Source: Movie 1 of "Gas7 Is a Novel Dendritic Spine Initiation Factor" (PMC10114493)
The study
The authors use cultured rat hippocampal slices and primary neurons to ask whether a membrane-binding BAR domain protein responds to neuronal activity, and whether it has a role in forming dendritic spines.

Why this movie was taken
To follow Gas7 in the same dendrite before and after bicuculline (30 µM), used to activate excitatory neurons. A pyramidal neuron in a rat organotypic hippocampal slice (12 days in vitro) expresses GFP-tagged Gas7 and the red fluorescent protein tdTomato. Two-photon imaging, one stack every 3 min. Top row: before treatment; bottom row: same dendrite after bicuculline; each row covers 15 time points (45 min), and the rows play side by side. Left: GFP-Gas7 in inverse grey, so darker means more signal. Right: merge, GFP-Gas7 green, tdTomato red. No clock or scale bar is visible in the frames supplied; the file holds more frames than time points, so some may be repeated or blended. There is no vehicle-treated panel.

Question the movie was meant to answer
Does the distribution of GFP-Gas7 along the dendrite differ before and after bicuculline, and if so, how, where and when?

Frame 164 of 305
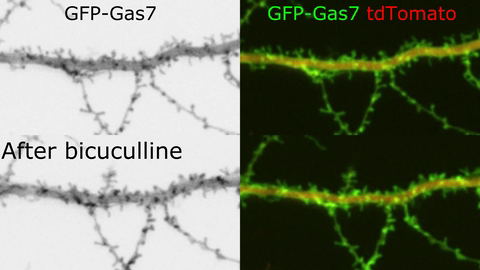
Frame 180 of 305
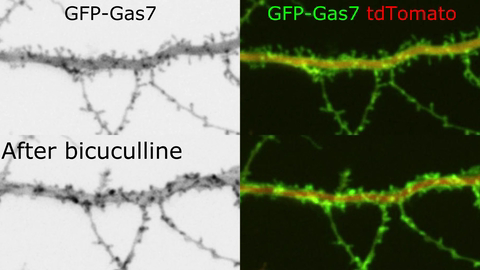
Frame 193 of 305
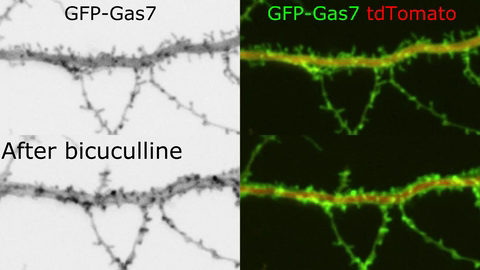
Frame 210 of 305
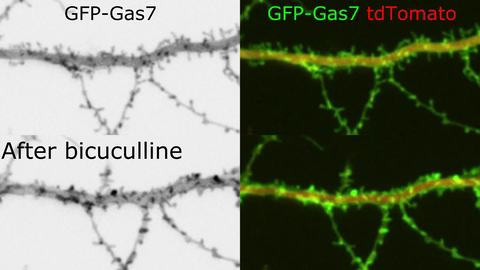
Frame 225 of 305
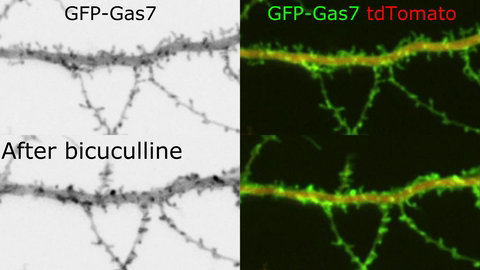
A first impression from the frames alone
A late second wave: Gas7 leaves the shaft core for the edges after the core had been refilling. Seen: after the shaft becomes more even up to frame 164, one stack step (by frame 172) brings a Gas7-poor, tdTomato-rich core with dense Gas7 edges. This lasts several stacks, condenses into a few foci (about 198-225), then fades as the core refills. The response therefore looks biphasic, with an early clustered phase, relaxation and a second clustered phase about half an hour into the series, rather than one rise and decay. Inference: cytosol-to-membrane switching may follow episodes of network bursting or calcium signalling that disinhibition is known to cause. A tilt or rotation of the dendrite is a serious alternative because it shifts in the same step.

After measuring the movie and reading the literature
Gas7 leaves one dendrite's core a second time
In one nerve-cell branch treated with a drug that excites neurons, the membrane-binding protein Gas7 moves from the middle of the branch toward its edges soon after the drug, drifts back over about half an hour, and then abruptly does so once more at about 36 minutes, just as the tissue shifts; the cause is unknown.

What cannot be tested comes first: the movie gives maximum projections of one cell, with no vehicle series, no single planes and no activity signal. The only other bicuculline movie is too noisy to confirm or exclude the event.

Gas7 is an F-BAR protein that the authors say moves from the cytoplasm of a dendrite to its membrane when inhibition is blocked, making clusters from which spines grow. The first reader thought this happened twice in Movie 1.

In that one dendrite the second event is visible. I traced the shaft in tdTomato and compared Gas7 with tdTomato in its core. Before the drug the ratio is flat near 0.79. Afterwards it falls to 0.68, recovers to 0.81 by stack 11 (33 min), and drops to 0.74 in one step at stack 12 (36 min), before climbing to 0.85. Core Gas7 falls 11%, core tdTomato 2-3%, and edge Gas7 rises 8%. Three of three shaft thirds and 21 of 27 blocks fall, more than at any other step. The diffuse floor drops while bright pixels multiply. Three of three rows without bicuculline show nothing similar, two of them in a different preparation.

One part of the reader's account fails: the core refills but the clusters do not fade. Bright area ends higher than at the step, partly because Gas7 signal rises overall. Nor is the drop confined to the right half.

Movement is the serious rival. The tissue shifts 3-4 pixels in the same step, and across the treated row larger sideways shifts go with larger changes in the ratio (rho 0.49, p=0.03). Direction is not predicted, comparable disturbances at other steps bring no drop, and blur or smear does not reproduce the intensity distribution, although smear matches the medians. I lowered my confidence to 58%.

The paper discusses only the first 12 minutes. Its Fig. 1D plots a late rise, about 1.10 to 1.37 between 33 and 36 min, with wide error bars. This cell alone could produce it (inference). Extended Fig. 1-1 gives no per-cell area curves, and Fig. 1C stops at 27 min.

The cause is untested. Recorded bicuculline bursts are seconds apart; seizure-like events recur within the hour in another slice model. Gas7 clustering needs PI3K. None of this was measured here.

Verdict: probably a second redistribution in one dendrite, of a kind already reported, whose average is already plotted. Nothing supports extending it to other cells yet.

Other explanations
1. Tilt, rotation or a changed projection (about 25% as main cause). FOR: 2.6-4.0 px differential shift in the same step; tdTomato width +0.45 px; tdTomato step correlation 0.893; shift size correlates with ratio-change size. AGAINST: 8->9 (correlation 0.894, ratio flat), 9->10 (shift 3.6/1.6 px, ratio rises) and 15->16 (shift about 1.9 px, correlation 0.891, ratio slightly up) bring no drop; shift does not predict the direction; rotation should not lower the diffuse Gas7 floor 17% and tdTomato 3%.
2. Motion smear falsely filled the core in stacks 10-11 (about 10%). FOR: they follow the fastest drift; a 3-px max-smear of stack 12 matches stack 11's core medians in both channels (109.7 and 139.0 vs 110.3 and 136.8). AGAINST: it predicts 80th percentile 149.6 (seen 135.2) and 20th 84.7 (seen 94.6); Gaussian blur fails; branch sharpness is equal in stacks 11 and 12; later refilling happens with mostly little movement.
3. Swelling diluting the core (about 5% alone; may accompany the main reading). FOR: shaft widens, tissue moves. AGAINST: tdTomato dilution is about a quarter of the Gas7 loss.
4. Laser, gain or display change (about 2%): panel means change under 1% in both channels.

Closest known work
NEAREST: PMC10114493 (source, opened): same redistribution within 12 min in 4 cells, and an unremarked late rise in the mean of Fig. 1D. LEFT AS NEW: that in one dendrite the core refills to its pre-drug level and then empties again in one step.
PMC4559358 (opened passages): Cobl and the F-BAR protein syndapin I gather at branch-initiation sites and disperse, under calcium/calmodulin control; different protein, local, no second bicuculline phase.
PMC9254409 (opened): depolarisation or glutamate raises PIP3 in spines but not the shaft; argues against a simple shaft-wide PIP3 rise.
PMC8663723 (opened passages): repeated seizure-like events in the first hour in hippocampal slices in 0 Mg/high K; mouse showed spreading depolarisation, rat did not; no Gas7.
PMC12347522 (opened passages): bicuculline burst clusters at 0.08-0.1 Hz in rat culture, far faster than this half-hour interval.
PMC8468246 (opened passages): review naming GAS7 as a candidate; no time course.
PMC6802115, PMC10132759 (openings only): GAS7 sheet assembly in phagocytosis.

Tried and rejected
First axis trace failed at the right end of late pre-drug stacks; repaired in a check, so a check pre values are not used. First zoom cropped out the shaft. Blur and smear simulations did not turn stack 12 into stack 11 on the percentiles, though smear matched the medians. Gain change rejected. Movie 2 replication too noisy. No recruitment in the lower side-branch window at the step: Gas7 mean 12.9->12.3, tdTomato 18.4->18.2. Shift against ratio change: no link with direction, but a link with size that counts against my reading (several correlations tried, uncorrected). Eight literature searches found no second-wave report for a dendritic BAR protein, limited to open titles and abstracts.

